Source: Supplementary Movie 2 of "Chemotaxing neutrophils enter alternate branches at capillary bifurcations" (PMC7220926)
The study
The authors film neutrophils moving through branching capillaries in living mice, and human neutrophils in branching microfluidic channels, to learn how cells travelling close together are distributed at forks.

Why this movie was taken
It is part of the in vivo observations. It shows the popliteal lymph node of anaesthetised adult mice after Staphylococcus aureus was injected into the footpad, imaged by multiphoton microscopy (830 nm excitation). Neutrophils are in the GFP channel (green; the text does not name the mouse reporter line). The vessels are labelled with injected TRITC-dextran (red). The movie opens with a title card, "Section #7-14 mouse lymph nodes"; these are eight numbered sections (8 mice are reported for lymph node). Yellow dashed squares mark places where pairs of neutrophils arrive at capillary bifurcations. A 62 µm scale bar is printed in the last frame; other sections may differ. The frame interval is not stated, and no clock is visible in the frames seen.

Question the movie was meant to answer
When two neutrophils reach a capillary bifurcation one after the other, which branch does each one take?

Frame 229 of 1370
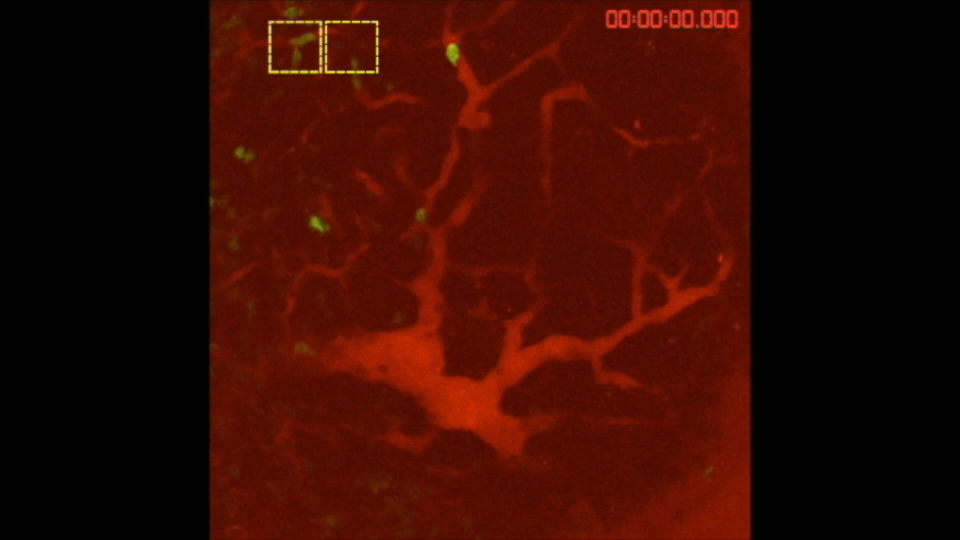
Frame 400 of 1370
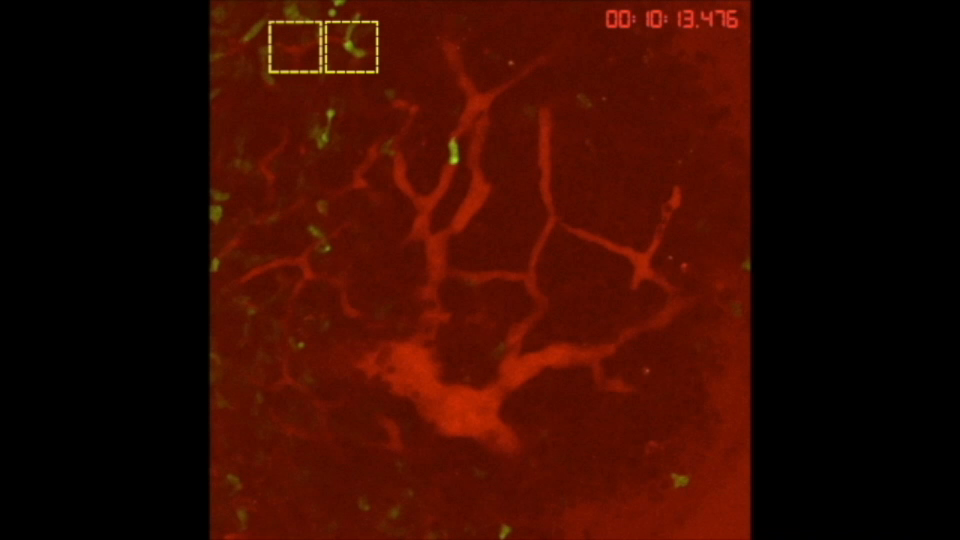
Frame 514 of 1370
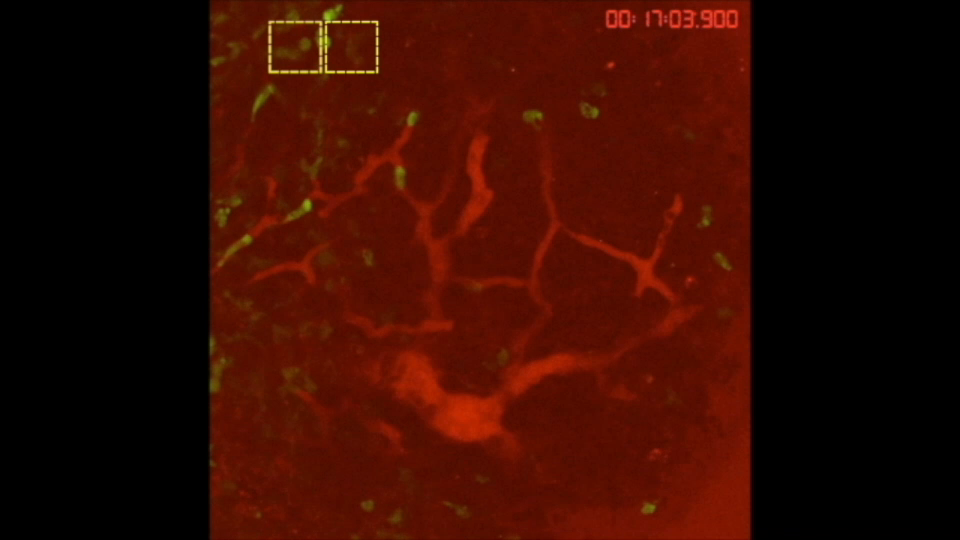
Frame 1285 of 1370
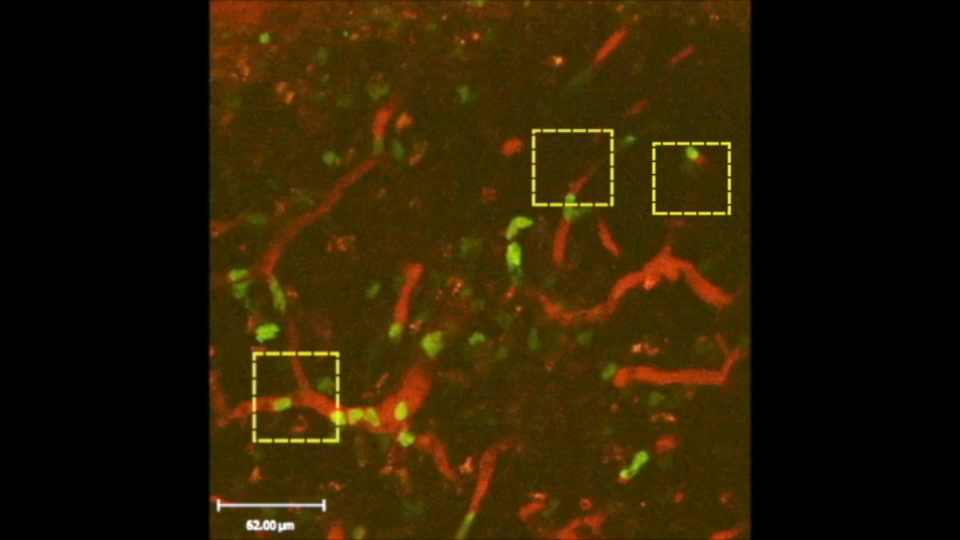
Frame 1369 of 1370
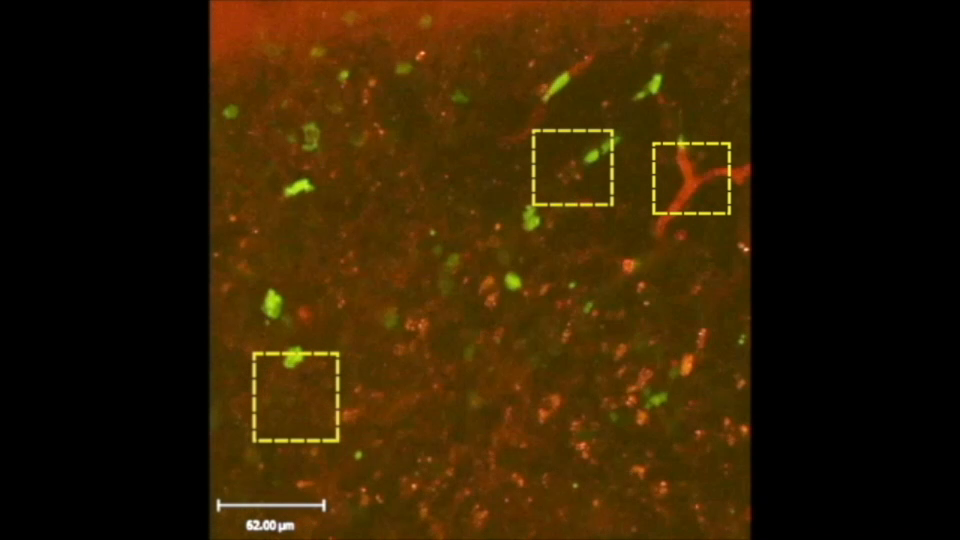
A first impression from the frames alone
A train of neutrophils meets an oncoming cell, packs end to end, then backs away together. About three touching cells advance, a fourth approaches from the other side, they close up and the group retreats by about 15 µm. Group reversal is not predicted by a rule for individual choices at forks. Inference: contact-induced repolarisation, fluid trapped between plugs, or a reversal of local pressure could drive it. Opposed travel in one lumen argues against simple carriage by steady flow.

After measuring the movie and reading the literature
Oncoming neutrophil stalls a capillary queue; front yields
In one capillary of an infected mouse lymph node, a file of neutrophils met a single cell coming the other way, packed against it, and its front then gave ground by about 15 µm while the oncoming cell went on in its own direction.

The cause could not be tested here: there is one event, no volume imaging, no polarity marker and no flow tracer. What follows separates what is seen from what is inferred.

Neutrophils in inflamed capillaries can crawl either way, so two files may meet in a tube barely wider than a cell. Section 14 catches one such meeting. On a U-shaped capillary near the field centre, about three cells advance down the left limb; the front of the file goes from 30 to 53 µm along the vessel between frames 1300 and 1321. A brighter cell, C, comes from the bottom of the U, from about 71 to 56 µm, touches the lead cell at 1324 and stalls until 1336. The right edge of the column then falls back 15 µm by 1357.

The first reader's wording needs narrowing. C does not retreat; it resumes its own course. Only the front of the train gives ground. The visible rear edge stays at 18-25 µm, the visible column shortens from 42 to 26 µm, and four visible cells become three. Retreat of the whole group is not shown.

Focal drift is strong and is the main threat. Debris on the same line nevertheless stays within a few micrometres and specks drift 2-3 µm. Later, dextran fills lumen beyond C that cells had occupied, which argues that C really moved. The lead cell's identity after 1345 is inferred.

My preferred reading, active yielding by the front cells, is just under even odds. Pushing by C fits the shortening; the gap that argues against it passes threshold in one frame only. Pressure is less likely because the cells first approached each other, but flow was not measured. Focal drift with an identity swap remains possible.

No train reversed in the other three movies, two of which I saw only in overview. In Movie 4, single cells turned back after a meeting in 2 of 6 hand-picked windows, and turning also occurs without contact.

The passages I read report fork choices. Fig. 1a shows this field with the vessel unboxed; the Supplementary Fig. 2 image was not viewed. Section 10 is the same recording as section 14 (29 of 29 frames match in order), so it is no replicate, and its separate listing in Table 1 deserves a query.

Crawling with and against flow in small vessels is known (PMC4192594), as is reversal of confined neutrophil-like cells (PMC8595366). What is left is one head-on meeting in a shared lumen: a modest new case of a known kind.

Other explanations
1. C pushes the train back. For: C touches A again from 1348; column shortens, as compression would give; rear edge static. Against: gap at 1342 with A already shifted back, but this is one plane-jump frame. Likelihood 0.25.
2. Pressure or flow carries all plugs together. For: the paper shows that neutrophils push fluid in the smallest channels. Against: C and the train approached each other, and the later movement looks staggered, though sampling is sparse. Flow unmeasured. Likelihood 0.12.
3. Focal drift with a swap of cell identity. For: strong drift; visible vessel ends recede the same way; four cells become three; rear edge static. Against: C is followed in steps of at most 4.6 µm as the brightest object of the column from 1318 to 1360, and dextran appears in lumen that cells had occupied. Likelihood 0.18 for the retreat, under 0.05 for the approach.
4. Whole-tissue shift: landmarks move at most about 3 µm, so it cannot give 15 µm.
5. Spontaneous turning unrelated to contact: cannot be excluded with one event; a turn without a contacting partner is seen in Movie 4.

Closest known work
Nearest opened: PMC4192594 (passages). Neutrophils crawl in small vessels with and against flow near S. aureus in mouse skin. Same: both directions of crawling in small vessels. Left as new: one head-on meeting in a shared capillary lumen and what followed.
PMC8595366 (opened in part): neutrophil-like HL60 cells in channels reverse on optogenetic stimulation of the rear; weakly polarised, slower cells do so more. Same: one-dimensional reversal. Differs: single cells in vitro, no collision.
Not opened, abstracts only: PMC11495937 (confined cells reverse under fluid force), PMC3773336 and PMC5161303 (one-dimensional collision outcomes), PMC4398973 (fly hemocyte repulsion on collision).
No neutrophil train yielding in a capillary was found in these, but the search was limited.

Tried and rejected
Whole-field drift as the cause: rejected. Duplicate frames within the event: adjacent frames differ throughout. Pure loss of focus: weakened, not excluded for the rear cells. Section 10 as a replicate: rejected, same recording. First drift script failed, replaced. Direct drift estimates for 1285-1297 hit the search bound and are not used. Retreat of the whole group: not supported, rear edge static. Movie 4 kymographs were not scored systematically; the 6 windows were chosen by eye. Searches gave no direct precedent.

